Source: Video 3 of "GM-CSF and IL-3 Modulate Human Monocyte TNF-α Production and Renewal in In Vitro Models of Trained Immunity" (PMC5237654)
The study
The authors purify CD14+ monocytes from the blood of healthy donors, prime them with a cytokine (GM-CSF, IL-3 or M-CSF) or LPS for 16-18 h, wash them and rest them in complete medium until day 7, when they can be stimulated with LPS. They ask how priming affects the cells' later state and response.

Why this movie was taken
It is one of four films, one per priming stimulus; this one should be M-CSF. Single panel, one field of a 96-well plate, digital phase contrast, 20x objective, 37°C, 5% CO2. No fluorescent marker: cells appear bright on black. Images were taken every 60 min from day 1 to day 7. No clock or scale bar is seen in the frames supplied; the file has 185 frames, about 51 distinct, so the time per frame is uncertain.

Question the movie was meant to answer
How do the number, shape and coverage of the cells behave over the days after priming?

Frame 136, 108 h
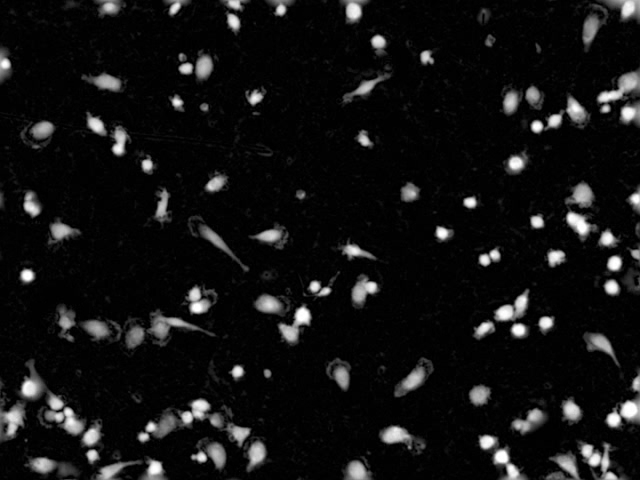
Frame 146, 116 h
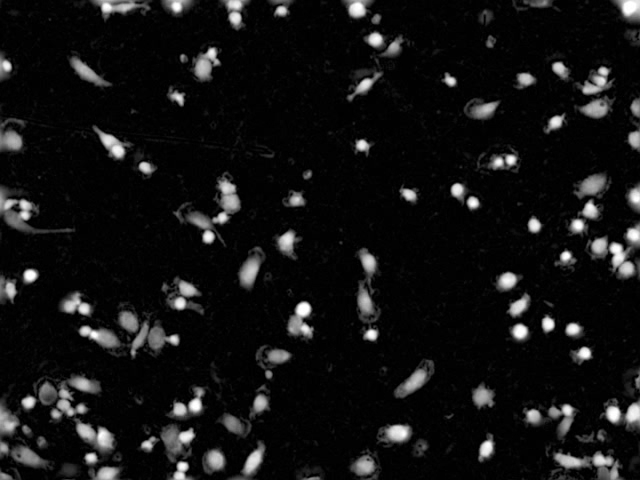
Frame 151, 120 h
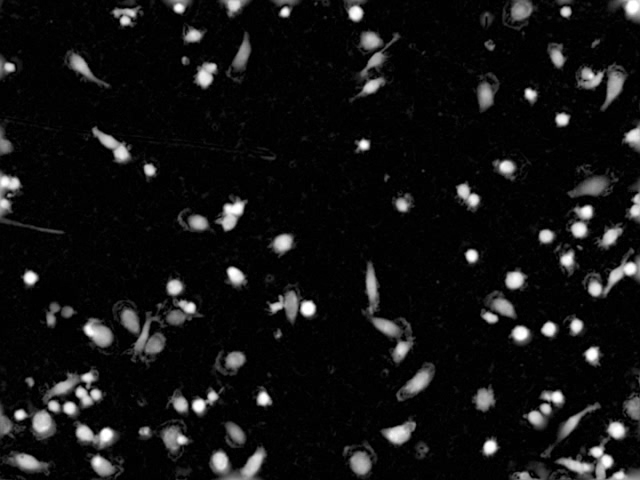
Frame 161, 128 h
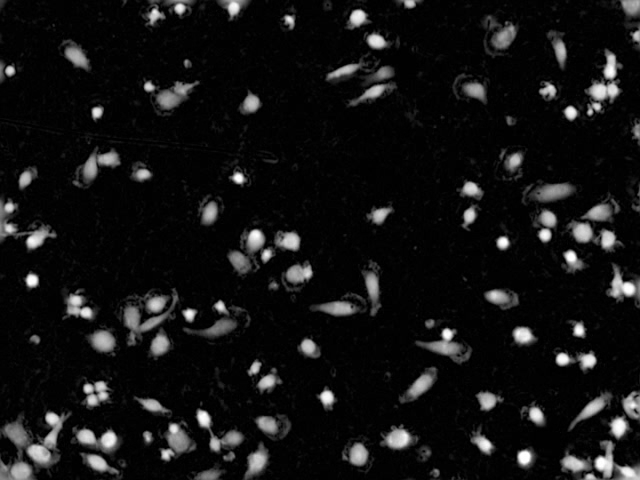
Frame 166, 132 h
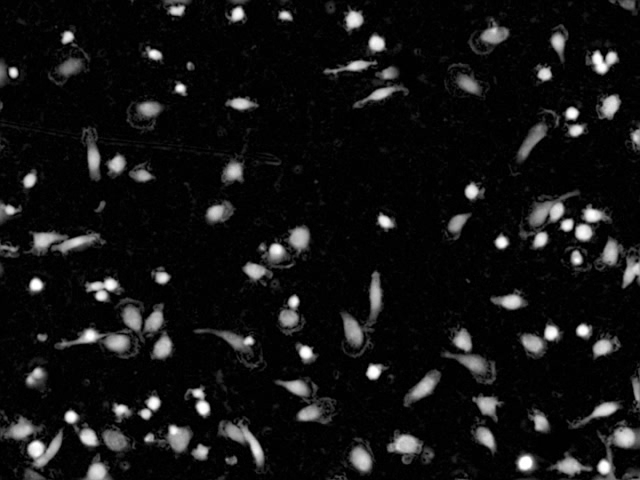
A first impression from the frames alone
Four spread cells keep the same neighbours and places for about 36 h, forming a loose ring with outward fronts. From 108-116 h to 144 h, four large ruffled cells appear to hold nearly the same relative positions, each within roughly a body length, while thin spindles and compact cells pass over and between them. At 132 h their tapered ends converge on a common centre with ruffles facing outward. By 140-144 h they have rounded and surround a small open space. The notes described this region as temporary contacts and rearrangement, and early clusters of compact cells did exchange members. If these are the same four cells, spreading here goes with holding a territory rather than more migration. Outward fronts could come from contact inhibition of locomotion (established in other cells), shared adhesion at the rears, or a local adhesive patch. Cell identity across gaps of about 4 h is inferred.

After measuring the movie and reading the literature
Slow macrophages stay neighbours without forming a ring
Three spread cells (not four) can be followed as neighbours for about 36 hours while they drift apart; most such lasting neighbours are what slow independent movement would give, and their ruffled edges do not consistently face outwards.

After priming with what should be M-CSF, monocytes spread into larger, ruffled macrophages. The first reader saw four hold the same places for about 36 h and end as a ring with outward fronts, and suggested that spreading goes with holding a territory. Dense tracking and staining, which that claim needs, cannot be done: there is one distinct image per about 4 h and no label.

The persistence is partly real. Three of the four cells can be followed through ten images, in steps averaging 5-8 pixels. The fourth enters around frame 161 and is clear only from 166. The three begin in a row, become a triangle and spread apart, its area growing from 202 to 1341 square pixels.

The fronts mostly fail. At 132 h, the frame singled out, the left cell's ruffle faces into the group and the right cell has none that is clear. Three of four face outward only in the last image. Across the field 137 of 305 fronts point away from neighbours, no more than chance; IL-3 agrees (439 of 876). The measure is weak, and its control failed in the GM-CSF film, so only a strong effect is excluded.

Staying put is common: 16 of 89 large cells remain within 25 pixels of their start, and the trio ranks 23rd, 27th and 36th stillest of 42 tracked cells. All 14 close pairs of tracked cells stayed close. Rotating each cell's own path still keeps 12.1 of them, so slow movement explains most of it. But swapping paths as well keeps only 10.5 (p 0.015). A small excess also appears late in the IL-3 film (132 against 121; p 0.004), and in GM-CSF at a wider linking gate. It vanishes at other settings and in LPS. Step directions of close pairs are uncorrelated in this film, and large cells are not regularly spaced.

I therefore give about 75% to individual slowness as the main cause. Crowding, weak adhesion or linking errors could supply the rest; contact repulsion is about 8%. Mechanism is untested and identity inferred.

The paper uses the videos only for cell number; Figures 5-7 and Fig. S10 plot area covered. Contact-driven domains are known in fly hemocytes and tiling in microglia; this group demonstrates neither. Interest is low.

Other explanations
1. Contact inhibition of locomotion with outward fronts. For: the trio widens and 3 of 4 fronts point out at frame 181. Against: at 132 h the left front points inward; field-wide 137 of 305 fronts face away from neighbours, mean cosine -0.074 against null 0.045 [-0.028, 0.135]; IL-3 439 of 876, 0.006 against 0.063 [0.019, 0.102]. These two negatives rest on a weak measure: rim direction predicts next displacement with cosine 0.27 +/- 0.07 (n=89) and 0.37 +/- 0.11 (n=41). In GM-CSF the control fails (-0.02 +/- 0.12, n=29), so that negative does not count. Neighbour glow may bias inward. About 8%.

2. Neighbour holding without fronts: crowding or weak adhesion. For: small late excess of kept pairs in M-CSF and IL-3. Against: not robust to settings; no step coupling in M-CSF. Close-pair step correlations in the dense films are slightly positive (GM-CSF 0.065 +/- 0.017, IL-3 0.081 +/- 0.028), which linking errors or crowd flow could give. About 10%.

3. Shared adhesion at the rears. For: the top cell's tail and the NE cell approach a common spot at 161-166. Against: gone by 171-176. About 3%.

4. Local adhesive patch. For: cells remain and others visit. Against: still cells are scattered over the field. About 4%; no marker.

5. Replacement by different cells. Unlikely for the three given short steps, but not excluded; a real ambiguity for the fourth cell at 156-166.

6. Display artefact: repeated frames inflate the frame count only; 10 distinct images remain and drift is small.

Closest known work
PMC4398973 (opened at passages), nearest: Drosophila hemocytes repel after lamella contact, space evenly and stay within domains. Same: macrophage-like cells with lasting regions. Differs: fast in vivo imaging; here there is no excess of outward fronts or regular spacing.
PMC12157663 (opened at passages): microglial tiling with stationary bodies at constant spacing. Differs: distances here grow and spacing is not regular.
PMC11687909 (opened at passages): mouse macrophage shape linked to speed and persistence in 3 h films. Differs: no neighbour retention over days.
PMC4342038 (opened at passages): elongation and ruffles go with spontaneous migration on AQP1 loss. Differs: no groups.
PMC4848558 (search listing only): human monocyte motility and Rho.
Left as new: only the count of lasting neighbours in these films and a small, unstable excess over independent motion. No opened paper reports that exact count.

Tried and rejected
First halo-direction measure was contaminated by neighbours' glow and replaced by a rim measure checked against next displacement, extended to GM-CSF and IL-3, where the control failed in GM-CSF. Checks (no output) and 17 (syntax error) were not used. Phase correlation on a faint scratch failed because moving cells dominated. My earlier statement that independent movement fully accounts for neighbour retention was too strong: the swapped-path null is exceeded in this film, so the claim was narrowed and its probability lowered. Six literature searches found no report of such groups.

